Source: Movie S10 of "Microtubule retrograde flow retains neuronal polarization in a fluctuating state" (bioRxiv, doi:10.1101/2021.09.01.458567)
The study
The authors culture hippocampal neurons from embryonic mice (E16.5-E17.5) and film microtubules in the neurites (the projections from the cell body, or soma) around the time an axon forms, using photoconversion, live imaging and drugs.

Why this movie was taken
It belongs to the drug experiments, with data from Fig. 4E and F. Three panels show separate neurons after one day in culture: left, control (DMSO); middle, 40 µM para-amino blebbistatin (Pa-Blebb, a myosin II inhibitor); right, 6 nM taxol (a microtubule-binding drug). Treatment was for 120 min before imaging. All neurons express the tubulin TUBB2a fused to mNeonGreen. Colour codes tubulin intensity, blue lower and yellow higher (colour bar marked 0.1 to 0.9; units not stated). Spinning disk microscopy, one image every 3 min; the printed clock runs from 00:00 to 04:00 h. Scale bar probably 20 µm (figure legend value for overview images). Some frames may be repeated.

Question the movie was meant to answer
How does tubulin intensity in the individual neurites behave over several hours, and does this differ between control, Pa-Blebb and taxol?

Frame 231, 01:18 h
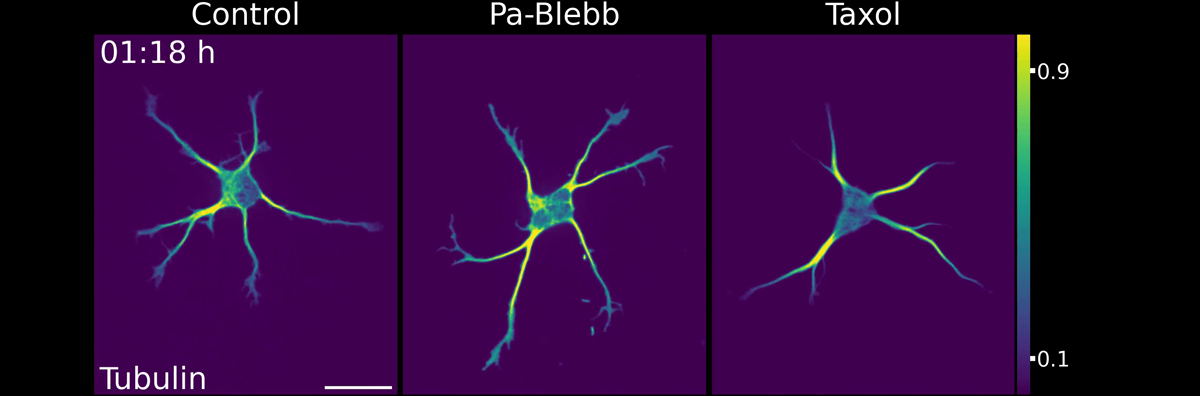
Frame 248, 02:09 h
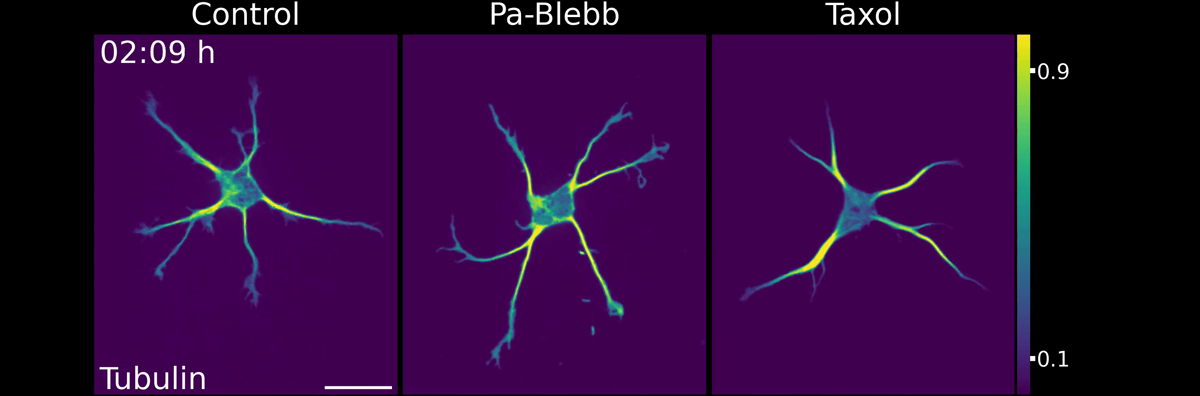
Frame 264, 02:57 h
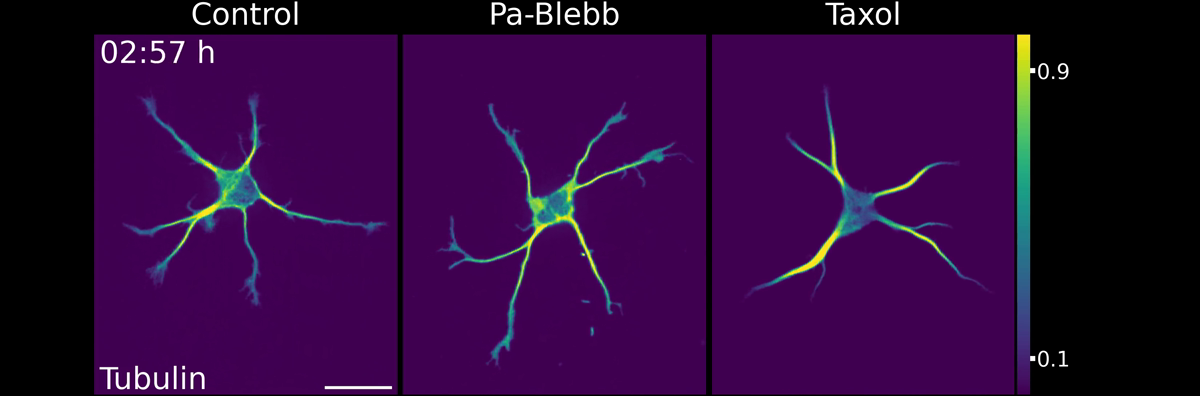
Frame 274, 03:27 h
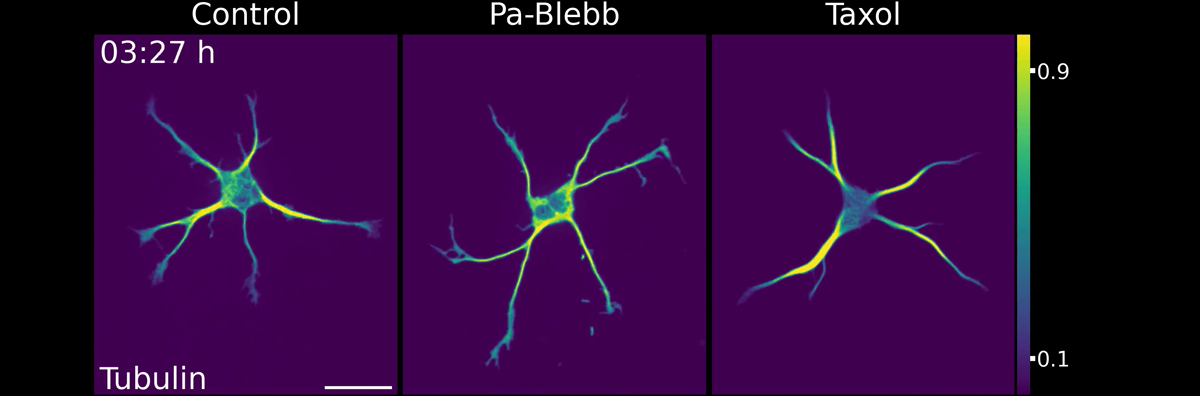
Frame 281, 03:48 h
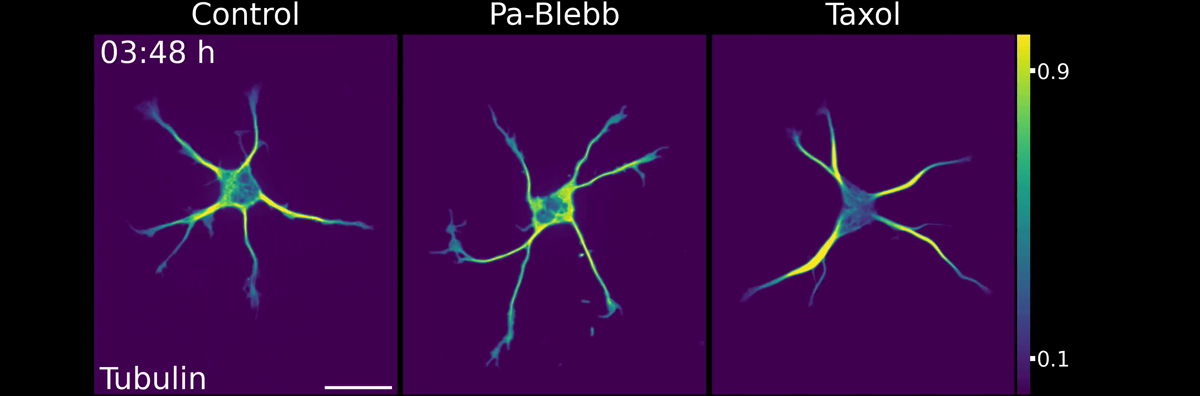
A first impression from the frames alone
With taxol, the tubulin-rich zone is centred partway along the shaft and leaves a poorer segment next to the soma. Seen: the lower-left taxol shaft is richest some distance from the soma, and its base is visibly poorer from 00:00 to 04:00. The rich zone thickens in place. The lower right-hand neurite also has its richest stretch mid-shaft, with a poorer base. In the control, enrichment usually starts right at the soma junction and extends outward. Established: taxol favours polymer at sites of existing stable lattice and alters microtubule dynamics. Inference: the polymer may grow around a stable bundle in place and lose continuity with the soma network. That would break the shaft-soma link that lets control neurites exchange tubulin. The notes describe gain and ranking but not this difference in position. Shaft thickness or height near the soma could mimic it, and there is only one cell.

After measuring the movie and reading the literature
Two taxol neurons: tubulin-poor neurite bases
In two of two taxol-treated young neurons the displayed tubulin signal is weaker where the projections leave the cell body and peaks some micrometres further out, whereas the one control neuron that could be measured fairly is bright from nearer the base; the cause, and whether taxol is responsible, is untested.

What would settle this is missing: a volume marker, depth information, a common display scale and more cells. The claim is therefore limited to displayed tubulin in two taxol-treated neurons and one control that could be measured fairly.

Within those limits, the taxol neurites are dimmer at the base. In the first half hour all four neurite roots of the movie's taxol cell hold 0.41-0.69 of their peak in the first 2 um; the control cell's five roots hold 0.75-1.03. The bright zone starts 3.6-9.3 um out, against 0.3-2.7 um. The margin is thin for the mildest neurite. A second taxol neuron, in Movie S9, agrees in six of six neurites (0.40-0.75), the mildest again touching the control range. Its neighbouring controls are saturated, so S9 supplies a repeat and not a contrast.

The rest of the description mostly fails. The lower-left base does not stay poor: it rises from 0.39 to 0.80, and its bright zone spreads towards both soma and tip. The bases of three of four roots gain tubulin. Only the lower-right neurite keeps a flat base while its outer shaft gains. Late lower-left profiles are heavily clipped.

Part of the dip is shape. The base is a wide cone, and summing across the neurite makes the deficit milder. Starting each profile where the neurite narrows to 2.8 um leaves an early dip of 0.74-0.78 in all four roots, but the upper and lower-left ones recover within 2-4 um, and later almost wholly; the two right-hand ones do not. One control neurite gives a low value (0.40-0.48) in this test when its origin falls inside the soma. Several control and pa-Blebb profiles are flattened by near-saturation, although the two unclipped control neurites still lack the early dip.

The taxol soma is also dim relative to its shafts, so I favour a wide, dim base continuous with a dim soma, with tubulin perhaps shifted into shaft polymer. I put this at 45%. Cause, polymer state and transfer are untested, and height or focus is a serious rival. The proposed disconnection is not supported: no gap is seen, and exchange was never measured. Slowed flow is not excluded, because the pa-Blebb counter-example is one near-saturated cell.

The source paper averages over neurites. Fig. 4C shows the pattern unremarked in the S9 cell; Fig. 4E largely hides it at higher contrast. The nearest paper opened, the published version PMC9635824, measures proximal density only in another experiment. What is left as new is a positional detail in two cells.

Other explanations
1. Height, focus or optical section at the base. For: wide bases, no volume marker. Against: the control cell in the same movie lacks it and it repeats in S9. Not excluded, about 25%.
2. Slower retrograde flow lets polymer accumulate along the shaft. For: the paper measures slower flow with taxol, and photoconverted taxol patches spread around their origin. Against: pa-Blebb slows flow too, yet its bases are bright; weak evidence, since that is one cell near saturation. About 15%.
3. Cell-to-cell variation unrelated to taxol. For: two taxol cells and one fairly measured control; control R also has a steep rise at the soma edge. Against: both taxol cells agree. About 10%.
4. Polymer grows in place and disconnects from the soma (first reader). For: LR only, 1 of 4 roots. Against: LL spreads both ways; bases of LL, U and R gain signal; no gap seen. Connection and exchange are untested. About 5%.
5. Display clipping. Cannot make the early unclipped taxol dip, but it may exaggerate the contrast by flattening control and pa-Blebb profiles, and it governs how visible the dip is (Fig. 4E).

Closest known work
NEAREST: PMC9635824 (opened, passages), the published form of this study. Same drug, stage and probe; taxol slows flow and lowers density cycles. It measures proximal (first 5 um) versus distal density only in a dynein-recruitment experiment with latrunculin B, and averages whole neurites for taxol. Left as new: only the position of the tubulin maximum in two taxol cells.
PMC12718633 (opened, passages): low-dose taxol dampens stable-microtubule sliding in developing hippocampal neurons; orientation and movement, not tubulin amount by position.
PMC2717962 (opened, passages): stable and dynamic tubulin by position along neurites, without live taxol treatment.
PMC9635826 (opened): companion paper; keyword search gave no relevant passage.
PMC5575062, PMC9897914 (not opened; search openings only): microtubule stabilisation or low-dose taxol in neurons.

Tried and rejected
In-place thickening: rejected for LL. Loss of continuity: not supported by bases that gain in 3 of 4 roots; not directly tested. Clipping as maker of the early taxol dip: rejected; clipping as flattener of control and pa-Blebb: not rejected. Choice of origin: shortens the early dip in U and LL but leaves 0.74-0.78 at 0-2 um in all four roots. S9 as a control comparison: impossible, saturated. The first clipping fractions per panel used wrong panel limits and were discarded. pa-Blebb UR took a wrong path and was dropped.

